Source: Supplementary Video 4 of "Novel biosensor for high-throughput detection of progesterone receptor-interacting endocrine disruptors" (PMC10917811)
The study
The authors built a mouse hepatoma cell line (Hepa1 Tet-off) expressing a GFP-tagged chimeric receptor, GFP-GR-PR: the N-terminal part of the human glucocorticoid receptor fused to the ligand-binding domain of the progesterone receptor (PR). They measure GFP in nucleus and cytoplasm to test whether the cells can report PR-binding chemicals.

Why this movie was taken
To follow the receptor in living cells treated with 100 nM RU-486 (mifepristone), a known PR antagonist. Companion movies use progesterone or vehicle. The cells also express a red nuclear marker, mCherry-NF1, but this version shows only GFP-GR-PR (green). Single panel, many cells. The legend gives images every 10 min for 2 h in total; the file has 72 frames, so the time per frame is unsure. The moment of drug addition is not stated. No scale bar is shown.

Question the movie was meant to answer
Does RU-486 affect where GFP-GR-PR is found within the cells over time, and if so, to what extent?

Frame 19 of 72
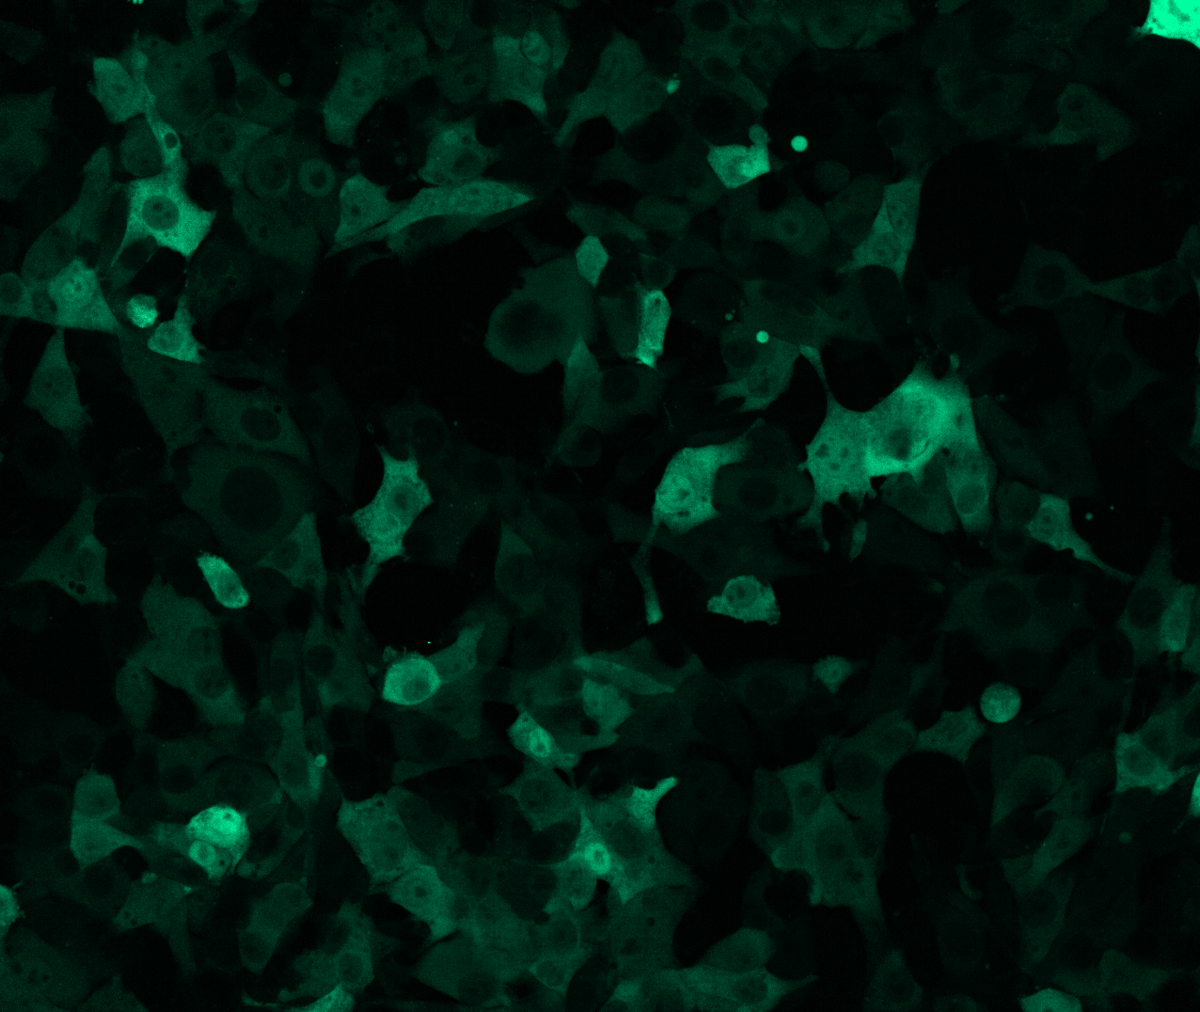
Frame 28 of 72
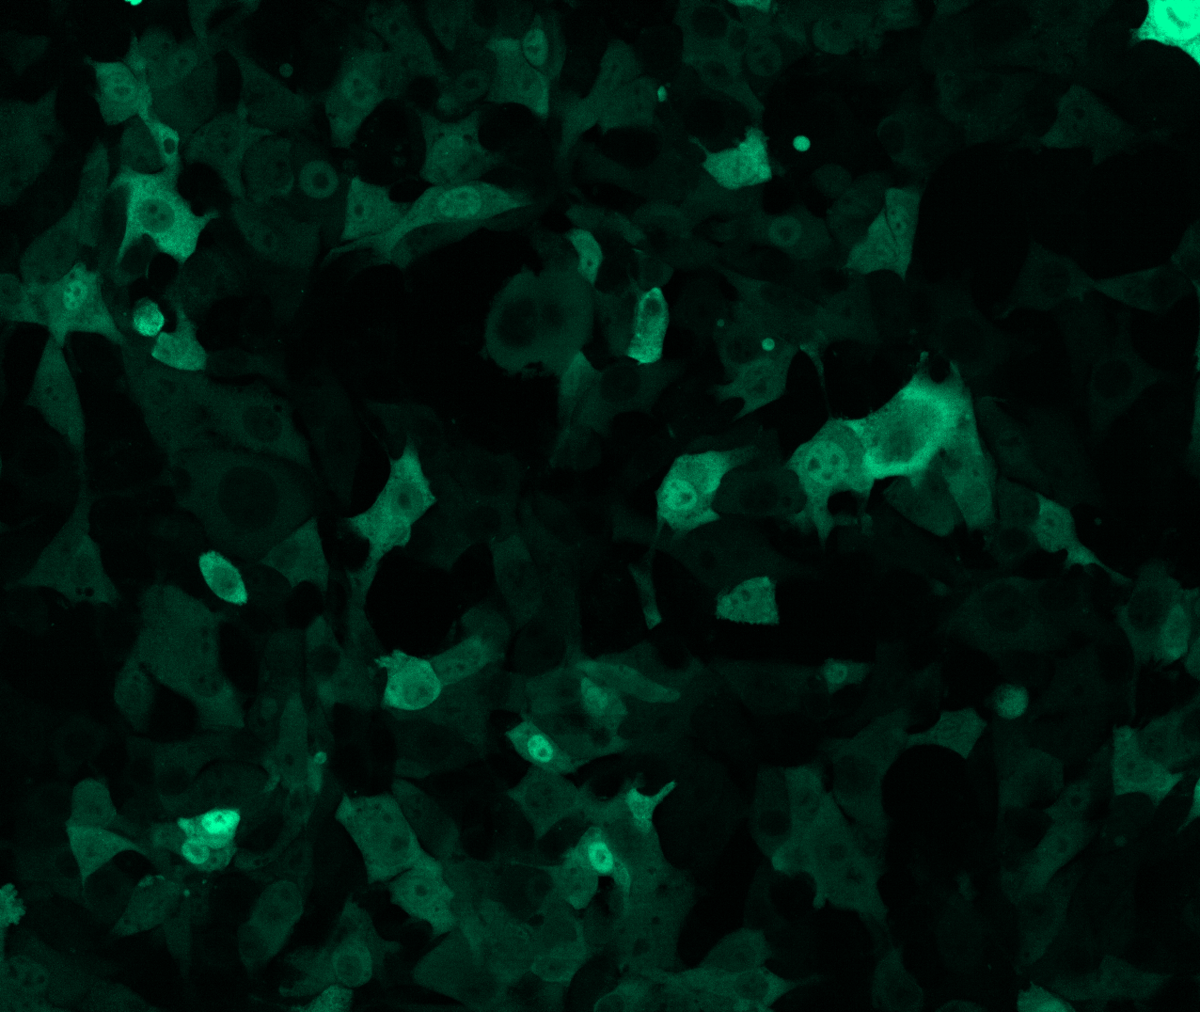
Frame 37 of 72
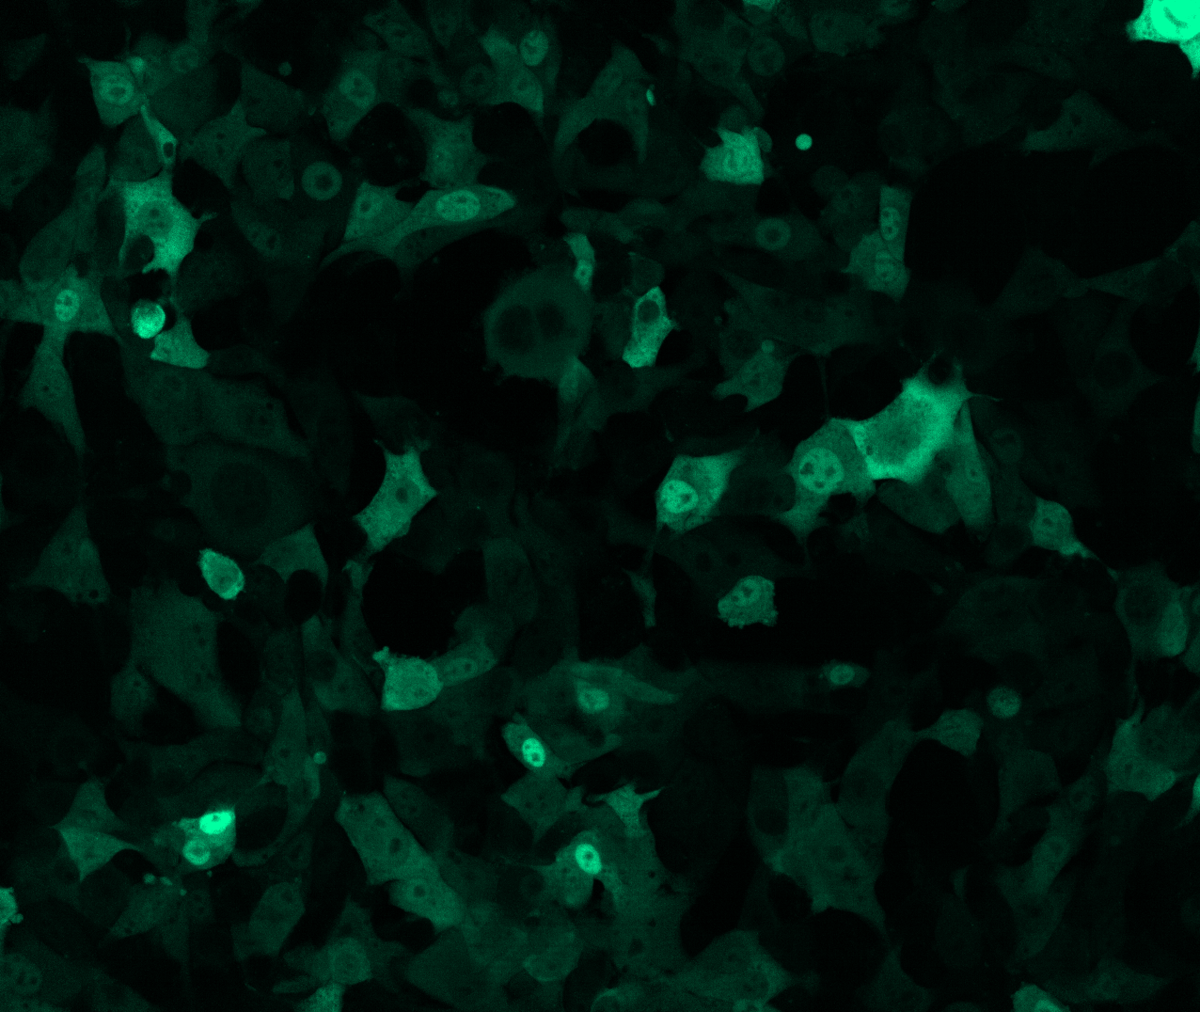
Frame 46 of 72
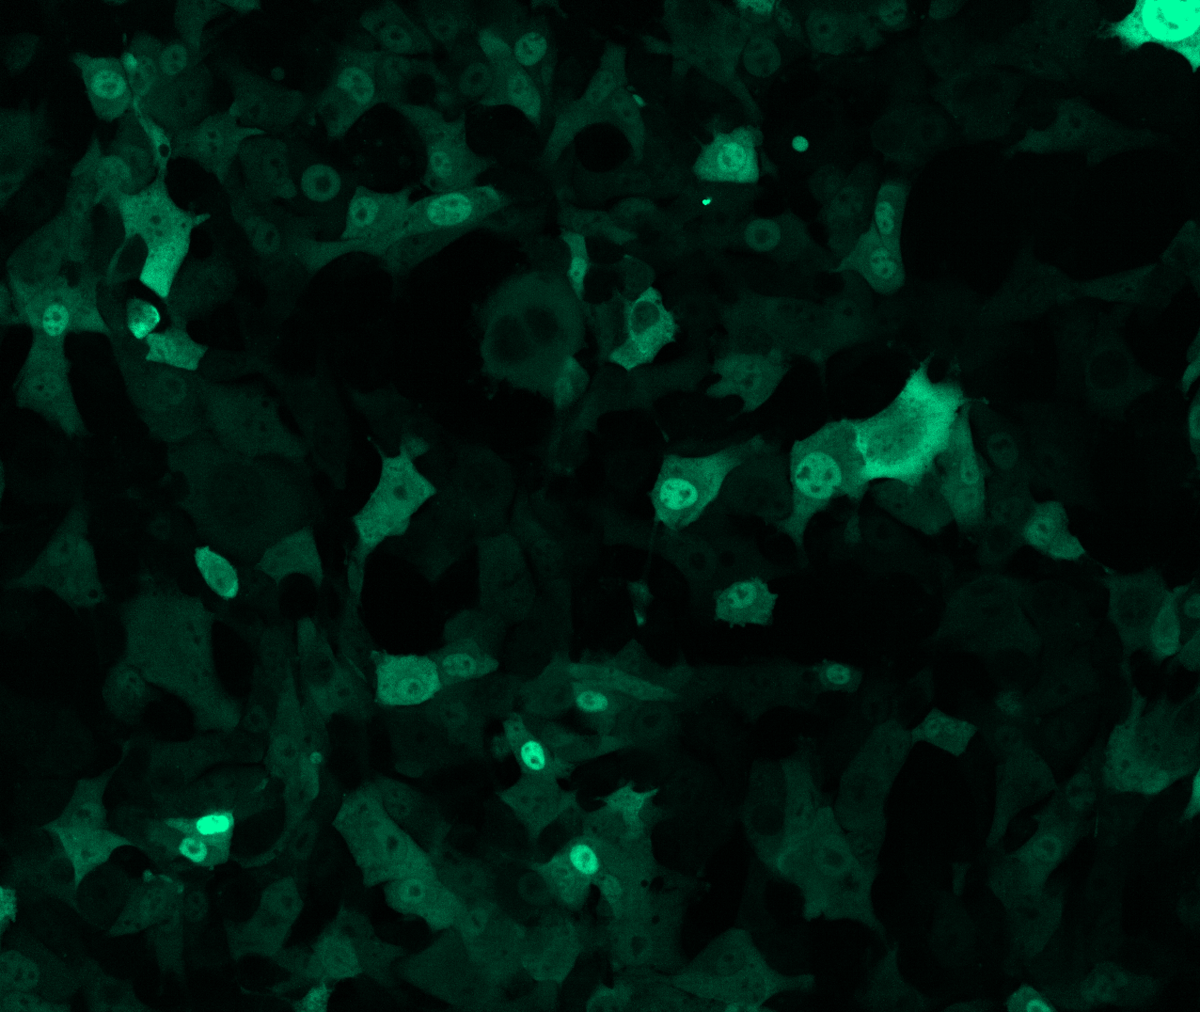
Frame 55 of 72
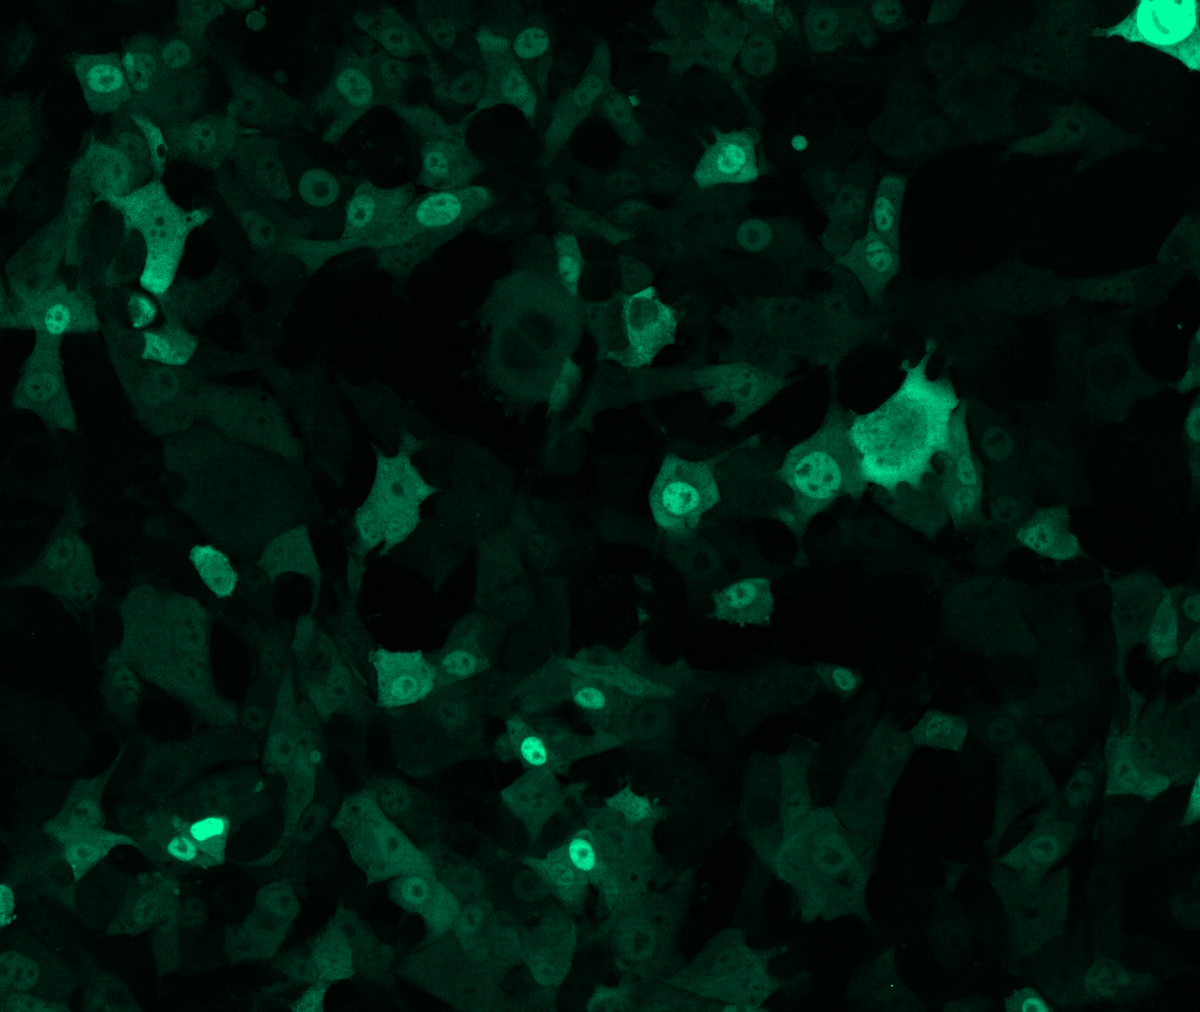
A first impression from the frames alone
Some cells lose nuclear exclusion but appear to stop near evenness instead of enriching. The upper-left bright cell starts with a clear dark nucleus, which fades by roughly frames 19 to 31, yet through frame 72 no distinctly brighter nucleus is obvious. The angular mid-left cell and the dim blocky cell also look nearly uniform late on, while neighbours show bright spotted nuclei. This may be a state distinct from both responders and refractory cells: receptor released from cytoplasmic anchoring and able to equilibrate, but not retained on chromatin. An antagonist could plausibly separate release from retention. The uniform look is seen at low magnification; the two-step reading is inference.

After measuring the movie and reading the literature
Cells that looked stalled were still filling nuclei
Cells that seemed to stop with equal receptor inside and outside the nucleus under RU-486 were, in all five nuclei measured, still slowly filling at the end of the film, and the field shows one continuous range of responses with no separate stalled group.

What cannot be tested comes first: there is one RU-486 field, it ends at frame 72, and nothing in it measures chromatin binding. The question is only whether the named cells stop at evenness.

They do not, as far as the film goes. Movie 3 is the same field with the nuclear mCherry marker, so nuclei can be followed when GFP alone hides them. The bright upper-left cell climbs from a nucleus/cytoplasm ratio of 0.39 to 1.04 and reaches evenness only in the last frames. The dim blocky cell has two nuclei, which cross 1 around frames 41-49 and end near 1.2, visibly brighter than the cytoplasm. The angular area contains two nuclei ending at 1.25 and 1.30, one plainly speckled. All 5 of 5 nuclei step up through each late block.

The caveat is size. None of the five late slopes, taken alone, lies outside the vehicle nuclei's 95% limit (73rd-92nd percentile), and both angular nuclei slow near the end. What supports a rise is its consistency, two measures agreeing in sign, and nuclei seen becoming brighter than cytoplasm.

Across 197 RU-486 nuclei, end ratios form one broad peak (median 1.13), and nuclei passing evenness do not slow: 0.0104 per frame just below 1, 0.0121 just above. Vehicle stays at 0.5; progesterone climbs to 4.8. Against a single population, fits to slopes prefer two or three components, possibly through outliers. Of 50 near-even nuclei measured with same-cell cytoplasm, 36 step up twice, against 48 of 170 for vehicle; 11 exceed vehicle scatter, and 7 do not rise. A rare true plateau therefore survives as a possibility, not among the named cells.

Why speeds differ is untested. End ratio goes with starting ratio and weakly with GFP and mCherry, partly perhaps through measurement.

The paper reports partial RU-486 translocation as well averages, and Fig 3B shows mixed cells; it plots no RU-486 time course. It is the nearest result, and what is left is single-cell detail. Related: uneven GR partition (PMC3146484), partial antagonist-driven AR translocation without speckling (PMC2572143), and AHR retained without DNA binding (PMC8440571).

Verdict: most likely a snapshot of slower cells in a continuous response, cut off by the end of the film.

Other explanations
1) A discrete 'released but not retained' state. For: a transient uniform look; 7 of 50 near-even nuclei with slope <=0 and 4 of 50 with |slope| <0.002; multi-component slope fits. Against: 5 of 5 exemplars rise, no peak at ratio 1, no dip in rate; the cleaner tracks leave only 2 of 31 flat. About 5%; chromatin retention is untested.
2) A graded approach to a modest steady level (about 1.2-1.3) in some cells, so that slowing is real but evenness is not the stopping point. For: both angular nuclei slow after frame 58; the paper's RU-486 response is partial. Against: still positive in 5 of 5 over frames 58-72. About 25%, overlapping with the best explanation; the film is too short to decide.
3) Cytoplasm above or below the nucleus flattens the ratio in thick or overlapping cells. For: overlapping nuclei. Against: upper-left nucleus began at 0.39. Contributor about 35%, sole cause 5%.
4) Focus, bleaching, saturation or scaling. For: frames 1-13 change more. Against: within-cell ratio, vehicle median flat, named cells unsaturated at 38-124 grey levels. About 1%.
5) Expression or cell state sets the speed. Late ratio v GFP rho 0.34, mCherry 0.37, early ratio 0.52, area 0.04; ring contamination or red bleed may create part. Compatible with the best explanation, cause untested.

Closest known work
Nearest: PMC10917811 (source, opened): same cells and drug, partial mean response; differs in well averages and no RU-486 time course. What is left here is only single-cell traces of that partial response, in one field.
PMC3146484 (passages opened): GR-EGFP cells range from nuclear exclusion to near-equal partition, tied to cell cycle; unliganded GR, HeLa.
PMC2572143 (passages opened): single-cell GFP-AR; antagonists cause partial translocation (70-80% of maximum) without hyperspeckling; different receptor, fixed endpoint.
PMC8440571 (passages opened): AHR stays nuclear without DNA binding or ARNT, a caution against reading evenness as failed chromatin retention; different receptor family.
PMC3515810 (abstract only): GFP-GR and GFP-AR relocation assay for water samples.

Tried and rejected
My first claim that 49 of 64 near-even nuclei are 'still rising' was too strong: 28% of vehicle nuclei pass the same test. I reran all nuclei with the same-cell mask and a vehicle null; the claim is narrowed to 5 of 5 named nuclei. The p-values of a check are dropped because frames are autocorrelated. Ring medians were replaced by the ring's 75th percentile because gaps and neighbours contaminate them. Multi-component slope fits were not read as classes because outliers and skew can drive them, but they remain a count against one continuous population. 'Angular 3' in a check duplicated track 305. Checks failed or ended early and were rerun.

